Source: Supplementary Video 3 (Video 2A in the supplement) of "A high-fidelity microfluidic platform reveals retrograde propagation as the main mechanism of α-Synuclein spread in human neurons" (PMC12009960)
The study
The authors grow midbrain dopaminergic neurons, made from iPSCs of a patient with an SNCA triplication (AST18 line), in two fluidically isolated chambers joined by patterned microchannels meant to let axons cross one way only. They add α-synuclein preformed fibrils (PFFs) to one chamber and study transport and pathology.

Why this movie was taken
It looks at a chamber to which fluorescent PFFs were added directly. Grey is brightfield; yellow-orange is PFFs carrying an ATTO dye (ATTO-568 in the results, ATTO550 in the methods). The neurons carry no fluorescent label. The leaf-shaped pattern at left is the 'fine leaves' microchannel array; the culture chamber is to its right. It is not stated whether this is the forward or reverse chamber. Spinning disk confocal, 20x water objective, one image every 15 min for 24 h. No scale bar or clock is visible in the frames.

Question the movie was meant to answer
Where are the labelled fibrils relative to cell bodies and neurites, and does their distribution or amount change over a day?

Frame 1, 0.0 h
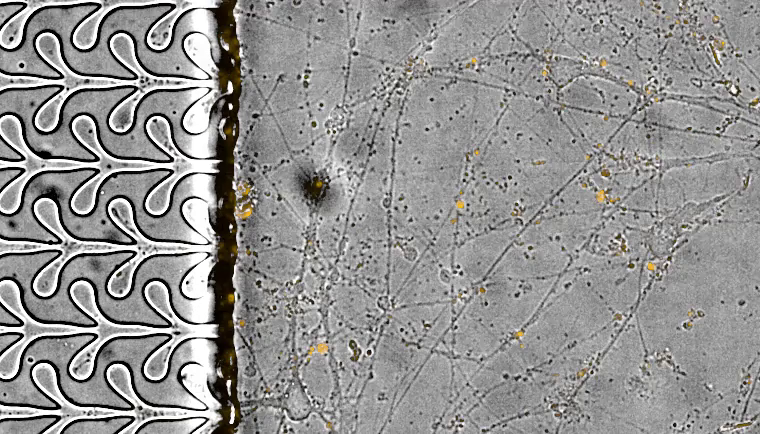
These human midbrain dopaminergic neurons carry an SNCA triplication, so they should make excess α-synuclein. They extend long neurites through an open chamber, and the leaf-shaped microchannels beside it are meant to let axons cross to a second chamber in one direction only. Preformed fibrils (PFFs) are assembled α-synuclein aggregates. In other iPSC-derived dopaminergic neurons they bind the surface partly through heparan sulfate before uptake (PMC12501064), and in mouse neurons they pass from endosomes to lysosomes (PMC12758206). The ATTO dye reports only the added fibrils, not recruited α-synuclein.

As imaging starts, the fibrils already form discrete clusters along neurites, on granular clumps near neurite crossings and apart from cells, with debris. The paper's fluorescence-only view of this same field also shows a fainter pool: PFFs trace the outline of a large cell with a broad process, and of a second cell in the upper bundle, while their interiors stay darker. This is the pattern expected of membrane-bound fibrils before much uptake, although it is not proof. Many neurites are beaded, which could mean varicosities or early degeneration. Alternate channels hold granular, probably neuritic, material with faint signal that strengthens at their mouths; bound PFFs or autofluorescence could give it. Opaque objects look tinted in the overlay simply because they are dark.

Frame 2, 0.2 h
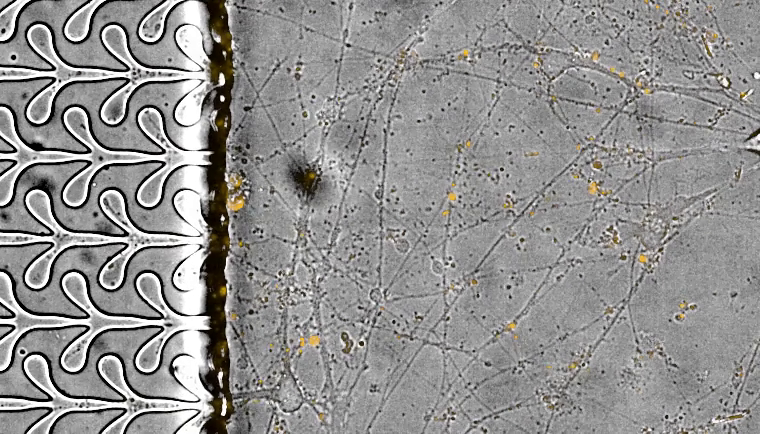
Over these 15 minutes the neurites and most of the fibril clusters keep their arrangement. The apparent movement is stage drift, because the microchannels, neurites and PFFs all shift together. The larger PFF clusters stay beside the same neurite segments and granular clumps, so they are probably anchored there, on the membrane, in slow or stationary endolysosomes, or on debris. Clusters away from any obvious neurite hold their places too, which suggests adhesion to the coated floor, so immobility alone is not evidence of uptake.

In other neurons, fast axonal carriers move at around a micrometre per second and could cross much of this field between images. Small PFF-containing vesicles could therefore be moving unseen. Granules in a few channel lobes look slightly rearranged, but a small focus change could explain that. The faint signal along some channels was there at the start and has not advanced. The beaded neurites show no evident new breakage or retraction.

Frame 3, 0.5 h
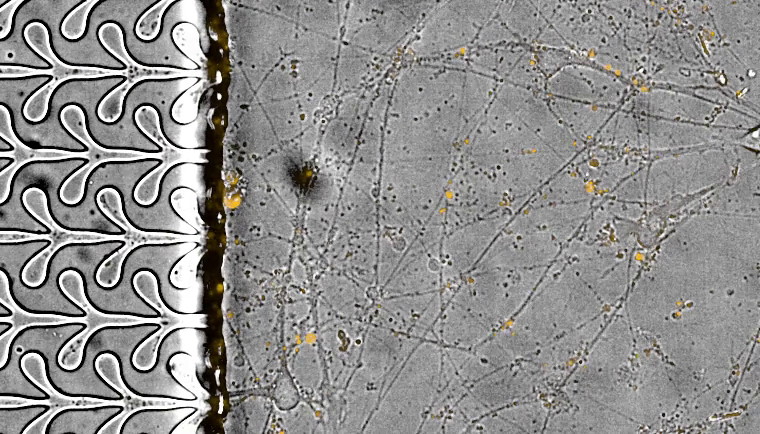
The large cell holds its shape while fibrils still coat it. Its smooth rounded zone, probably the nucleus, and the granular zone beside it become sharper by 0.5 h, but this is mainly settling focus: its broad process already ran its full visible length at 0.0 h, lined with PFFs, so no extension is seen. Without a cell marker, this could be a neuron, a remaining progenitor or a glia-like cell.

In the fluorescence-only view the fibrils follow the outline of this cell, its process and several fine side processes, which fits a pool spread over the membrane. The interior is only slightly brighter than at the start, a change that focus could produce. The bright PFF cluster at the cell's edge keeps its place on the adjoining neurite bundle, as do the larger clusters elsewhere once drift is allowed for. A few granules in one channel lobe are rearranged again, which makes real local movement there somewhat more likely, without a matching change in PFF signal.

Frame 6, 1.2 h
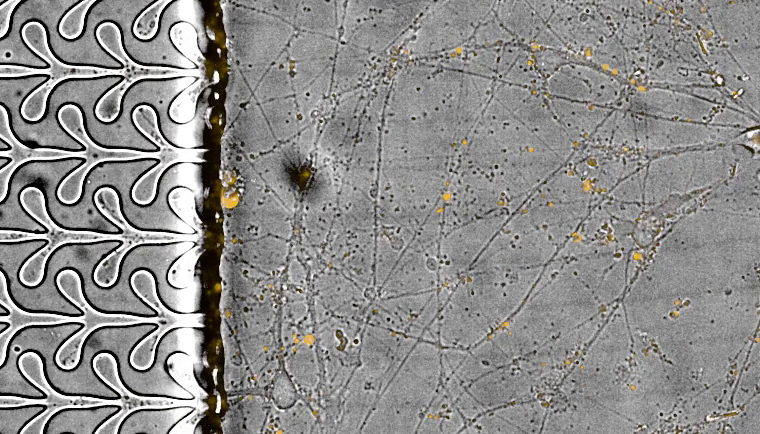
Fibrils are starting to collect inside the outline of the large cell while new PFF material lands nearby. The cell keeps its body and broad process. PFFs still line its edge and fine side processes, but a diffuse signal now strengthens over the granular zone and leaves the smooth, probably nuclear, zone dark. Early endocytosis of membrane-bound fibrils would do this; folding of the membrane above the granular zone would look similar.

Between 1.0 and 1.2 h a bright ring-like PFF cluster appears on the neighbouring neurites, about one cell-body width from the granular clump. The clump loses no signal, so the cluster was probably not pulled from it; a PFF clump arriving from the medium or coming into focus is more likely. Other sites brighten too, including a cluster on the bare floor and a spot in a channel lobe at the chamber's edge, so PFFs are also accumulating without uptake by these cells. A cell or cell cluster begins to edge into the chamber's far side. The bright cluster at the large cell's edge stays put, and the neurite network shows no clear degeneration.

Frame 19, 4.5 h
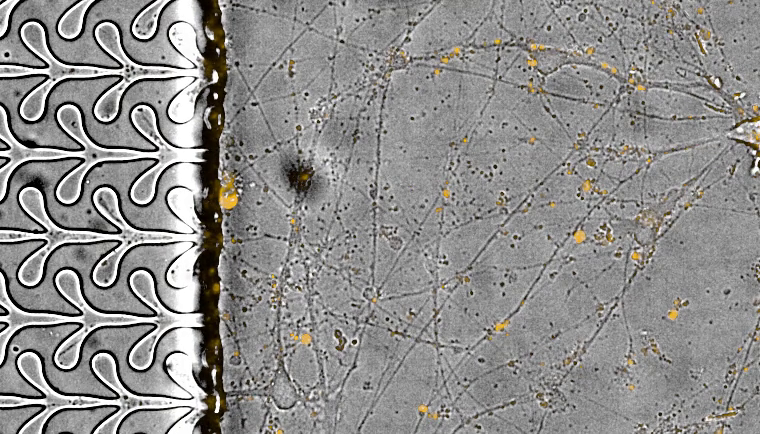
The large cell draws its fibrils from its edge to a focus beside the nucleus. The PFF line along its outline and broad process fades and its fine side processes become sparser, while signal over the granular zone rises about 1.7-fold; signal over the whole body rises only about a sixth, so most of this looks like redistribution. The smooth nuclear zone stays dark. The second cell, in the upper bundle, likewise fills from its outline inward. In mouse neurons internalised PFFs reach endosomes and then lysosomes within about 3 h (PMC12758206), so uptake is the simplest reading, although no surface signal was removed to prove it.

The cluster that landed beside the granular clump grows until about 2 h, then stops, while the clump keeps its signal. A cluster on the bare floor more than doubles, so settling from the medium also adds PFFs. Existing sites brighten while the number of spots stays similar. The spot in the edge lobe of the channels also strengthens; faint signal deeper in the channels does not advance. At the far side a PFF-decorated cell or cell cluster pushes well into view, furthest around 3 h, and neurites tighten toward it. The network shows no general fragmentation.

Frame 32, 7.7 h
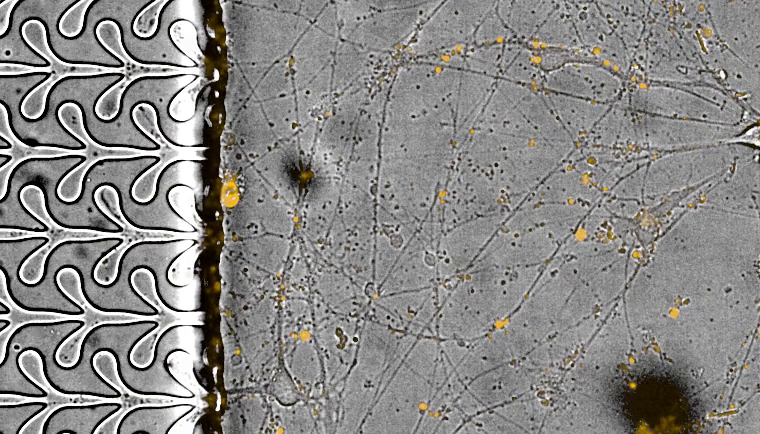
PFF loading slows while neurites keep rearranging under tension. Clusters on the neurites, granular clump and bare floor have almost levelled off. The large cell keeps its broad process and its perinuclear PFF focus, which brightens only slightly over the granular zone beside the smoother, probably nuclear, area; endolysosomes collecting there would fit. A new PFF cluster builds on the flank of the cell near the microchannel wall, and faint granular signal rises within that cell too, as it did earlier in the other two.

At the chamber's far side, the cell or cell cluster withdraws to the edge by about 6–7 h, leaving taut processes drawn to a point, then starts to edge back by 7.7 h. This suggests changing contraction; neighbouring processes shift with it.

Between 7.4 and 7.7 h a large, out-of-focus mass appears over the lower neurites. It brings no PFF fluorescence of its own: it only blocks the brightfield. Its abrupt arrival fits a drifting clump of dead cells or debris. The edge lobe of the channels keeps gaining PFF signal, while the deeper channel signal stays faint and steady.

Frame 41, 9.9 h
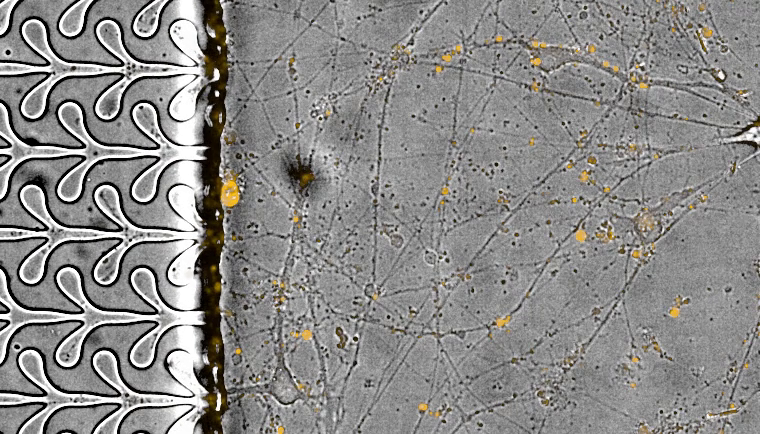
PFFs remain associated with the same neurites, granular clumps and patches of floor, while three cells now hold them over their bodies. The large cell keeps its broad process, and its PFF focus stays over the granular zone and brightens slightly, which favours attachment to the cell over fibrils stuck to the floor beneath it. Perinuclear endolysosomes could hold them, but so could the outer membrane. The cell near the microchannel wall becomes broader and more angular, probably through cytoskeletal spreading, as the cluster on its flank grows by about half. The far-side cell moves back into view, so its earlier withdrawal was temporary.

The opaque mass stays over the lower neurites until 9.6 h and is gone by 9.9 h, supporting a loosely settled clump of dead cells or debris. PFF fluorescence there is the same with the mass present and absent, so its departure removes no fibrils. The uncovered neurite and its PFF spots remain in place. Neurites show no general breakdown; PFFs keep gathering in the channels' edge lobe, without advancing farther in.

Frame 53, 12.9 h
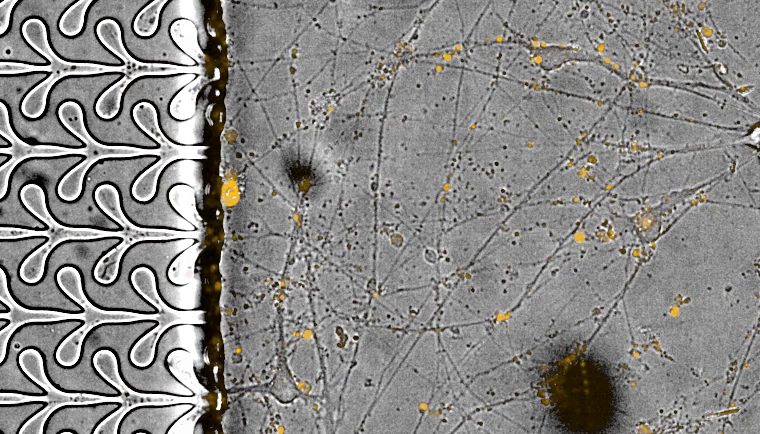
Most fibrils stay where they were, while a few cells keep concentrating them. In the large cell the PFF focus beside the nucleus becomes slightly brighter, although the signal over the whole body no longer rises; clustering of endolysosomes near the nucleus could do this, as could surface fibrils drawn together by the membrane. The cluster on the flank of the cell near the microchannel wall grows by more than a third and signal within that cell's body rises a little, while the cell narrows again after spreading. A small rounded body in mid-chamber begins to take on PFF signal. Clusters on the bare floor no longer grow. The lower neurite that had sagged toward its PFF cluster appears straighter, suggesting continuing tension, and the far-side cell draws back again by about 12 h.

Between 12.6 and 12.9 h a large opaque mass settles over the lower neurites, probably floating dead cells or debris. The row of dots seen through it is the PFF-bearing neurite beneath, whose spots were there before it arrived; the mass adds no fluorescence. Visible neurites remain intact, and PFF signal does not advance beyond the channels' edge lobe.

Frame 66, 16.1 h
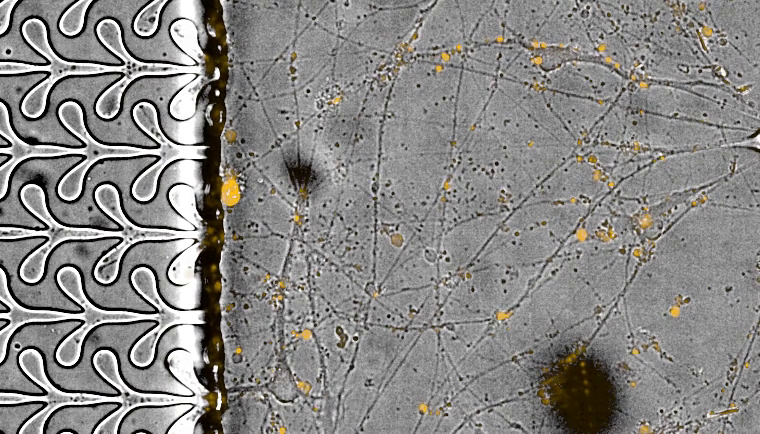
The anchored PFF clusters hold for another three hours while a few cells and processes go on gaining signal. Large clusters on neurites, on the bare floor and beside the microchannel wall neither grow nor disperse clearly. In the large cell the perinuclear PFF focus becomes brighter and its smooth, probably nuclear, zone is again sharply outlined beside it, so the focus sits next to the nucleus rather than over it; endolysosomes or surface-bound fibrils could do this. Along the upper bundle, the second cell becomes shorter and more compact as signal within its outline rises, and nearby PFF spots shift with the processes, suggesting that they are carried by contraction. The small rounded body in mid-chamber also brightens.

From about 13 h a PFF spot grows on a granular clump near the upper neurites, and toward 16 h a neurite segment entering the nearby upper crossing begins to brighten. Local displacement, new arrival or transport could do this.

A curved thread in one channel lobe changes shape, as a trapped neurite might, without evident PFF signal. The opaque mass stays in place, so it is settled rather than drifting; neurites around it remain intact.

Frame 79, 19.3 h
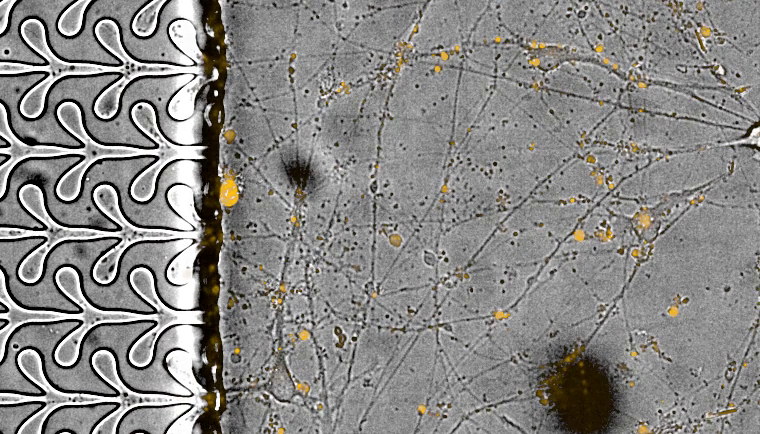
A thin PFF-bearing process lengthens across the chamber, the clearest directed movement so far. From about 17 h, signal strengthens along the neurite that leaves the upper crossing; between 17.3 and 17.6 h it departs from that neurite at an angle, and its leading end then extends over several cell-body widths, reaching the granular tangle near the wall by about 19.3 h as a string of fine spots. It has no clear brightfield counterpart. A growing neurite carrying PFFs fits best, but PFFs spreading along an existing thin process would look alike. The advance is far slower than fast vesicle transport; in mouse cortical axons α-synuclein fibrils move with slow-component kinetics (PMC4789229).

At the chamber's far side, the cell or cell cluster edges back into view from about 17.8 h, with taut processes still converging on it as tension changes. The large cell keeps its broad process, and its perinuclear PFF focus brightens slightly. The PFF spot on the upper granular clump shifts as the clump rearranges, so local traction probably moved it. The thread in the channel lobe bends and compacts without evident PFF signal, and the large clusters show no clear growth or loss.

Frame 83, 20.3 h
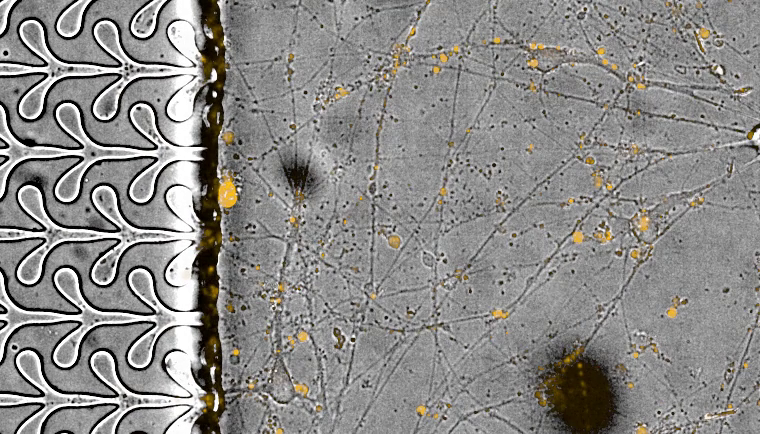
PFFs keep building up along the newly labelled process: its string of spots roughly doubles in brightness this hour without shifting noticeably. Continued delivery along the process, or growth of its varicosities, could do this; a small focus change contributes, because the whole field looks crisper at 20.3 h. The PFF spot on the upper granular clump, near the start of this route, also strengthens.

Elsewhere the system is close to steady. The large cell's body is clearly outlined and its perinuclear PFF focus keeps its brightness and place beside the nuclear zone, so the fibrils held there are neither lost nor dispersed. The neighbouring granular clump and the bright cluster beside it hold the same signal, so the clump is not feeding on its neighbour or taking up new PFFs. The cell near the microchannel wall loses its crisp outline again, consistent with its repeated shape changes. Material in the channel lobe shifts slightly, and PFF signal in the channels does not advance.

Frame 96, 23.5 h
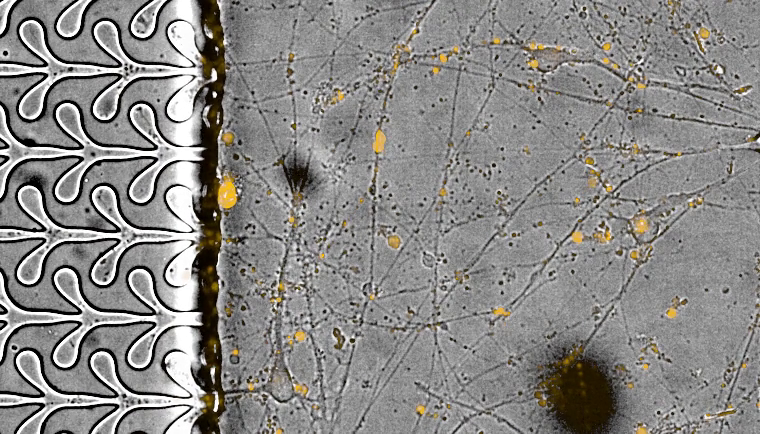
A neurite gathers a large new PFF deposit, the clearest local increase of the day, on the route that had already filled with PFF spots. A small spot appears at 21.0 h, just before the point where the labelled process leaves the thicker neurite; by 21.3 h it has spread back along the neurite to its full length, and it fills in and brightens until about 23 h. The dye marks only added fibrils, so this cannot be recruitment of the neuron's own α-synuclein. Its position and stepwise growth over nearly two hours fit PFF carriers piling up at a stalled site; a clump from the medium landing and coming into focus remains possible, and neighbouring spots show no matching loss.

In the large cell, the PFF signal is brightest and most compact yet, next to the rounded nuclear zone, as clustering endolysosomes would produce, although surface fibrils could be drawn together too. The second cell, in the upper bundle, also gains signal within its outline. The far-side cell retreats from view again by 23.5 h, supporting shifting tension, and the cell near the wall becomes tapered. Other large clusters hold still, neurites show no general breakdown, and channel signal does not advance.

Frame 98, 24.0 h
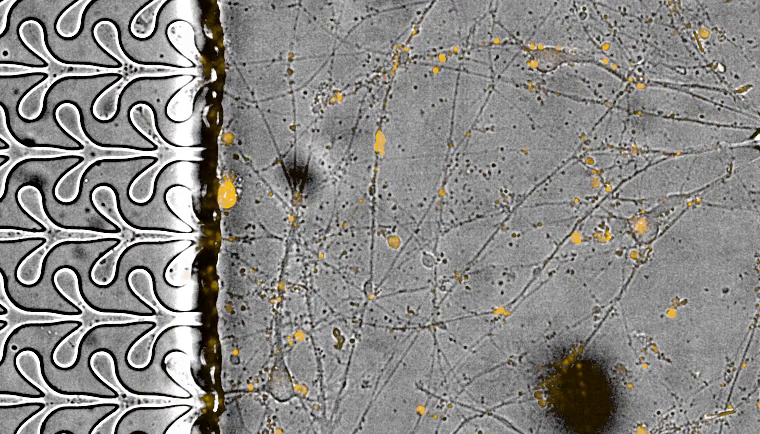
The day ends with the fibrils held on the same neurites, cells, clumps and floor while tension keeps shifting. The new deposit keeps its length and brightness on its neurite, so its growth has stopped; a halted delivery or a single clump that stuck would both fit.

In the large cell, the PFF focus stays compact and as bright as half an hour earlier, so the fibrils gathered beside the nucleus are retained. The cell near the wall broadens slightly, and the far-side cell begins to re-enter view as its processes converge.

Over 24 h, then, PFF signal above background rises by roughly two thirds, mostly in the first eight hours, as existing sites brighten. Three cells change from a PFF-lined outline to signal over the body, and the large cell concentrates it beside the nucleus, a sequence that fits uptake without proving it. Late on, a PFF-bearing process lengthens and a deposit forms on the same route. Neurites survive without general breakdown. PFFs gather in a channel lobe at the chamber's edge, but faint signal deeper in does not advance. Seeding of the neurons' own α-synuclein cannot be judged from this dye.

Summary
Added PFFs stick to neurites, cells, debris and floor; in other neurons they enter by endocytosis and reach lysosomes (PMC12758206). The dye follows only these fibrils, not the neurons' own α-synuclein. At 0.0 h PFFs form scattered clusters and, in the paper's fluorescence-only view of this field, thinly line the outlines of cells. By 4.5 h the large cell has lost much of this line along its process and gained a focus beside the nucleus, which brightens slowly to 24.0 h. Clusters on neurites, wall and bare floor brighten mostly in the first eight hours, then level off. Neurites shift under tension as the far-side cell enters and leaves view, without general breakdown. Opaque masses, probably debris, cover part of the field from 7.7 to 9.6 h and from 12.9 h; they carry no evident PFF fluorescence. From about 17 to 19.3 h a thin PFF-bearing process lengthens across the chamber, and between 21.0 and about 23 h a large deposit forms on the same route.

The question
The movie answers much of this. PFFs lie on neurites, granular clumps and cell bodies, and also on bare floor and debris. Their distribution changes: three cells go from outline to body signal, one process becomes newly labelled, and one neurite gains a deposit. Signal above background rises by roughly two thirds, mostly early, while the number of spots stays similar. That is gathering and brightening in this focal plane, not a measured total, because bright spots saturate and material can settle from the medium, as the floor clusters show. PFFs also gather in a channel lobe at the chamber's edge; faint signal deeper in some channels is present at the start and does not advance. Small, fast carriers could be missed at 15-minute intervals, and overlap cannot separate surface from internal fibrils.

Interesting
First, the large cell's perinuclear focus roughly doubles between 0.5 and 4.5 h while signal over the whole body rises only about a quarter, so fibrils mostly move inward. I am confident of the redistribution and fairly confident of uptake. Trypan blue or trypsin to remove surface signal, LAMP1 imaging and cell-type markers would test this.

Second, the late process advances several cell-body widths in about two hours. It could be a growing neurite carrying PFFs or slow spread along an existing one; I favour growth, with low confidence. The deposit then forms over nearly two hours just before the branch leaves its neurite, which fits stalled cargo but could be a stuck clump. A membrane label, imaging every second in z-stacks and PFF washout beforehand would separate these.

Third, the far-side cell repeatedly leaves and re-enters view while its processes stay taut and neighbouring PFF spots shift. Traction may redistribute fibrils without vesicle transport. The movement is clear; its effect on the fibrils is only suggested. Blebbistatin should reduce both if myosin II drives them, and surface-bound inert beads would show passive carriage.

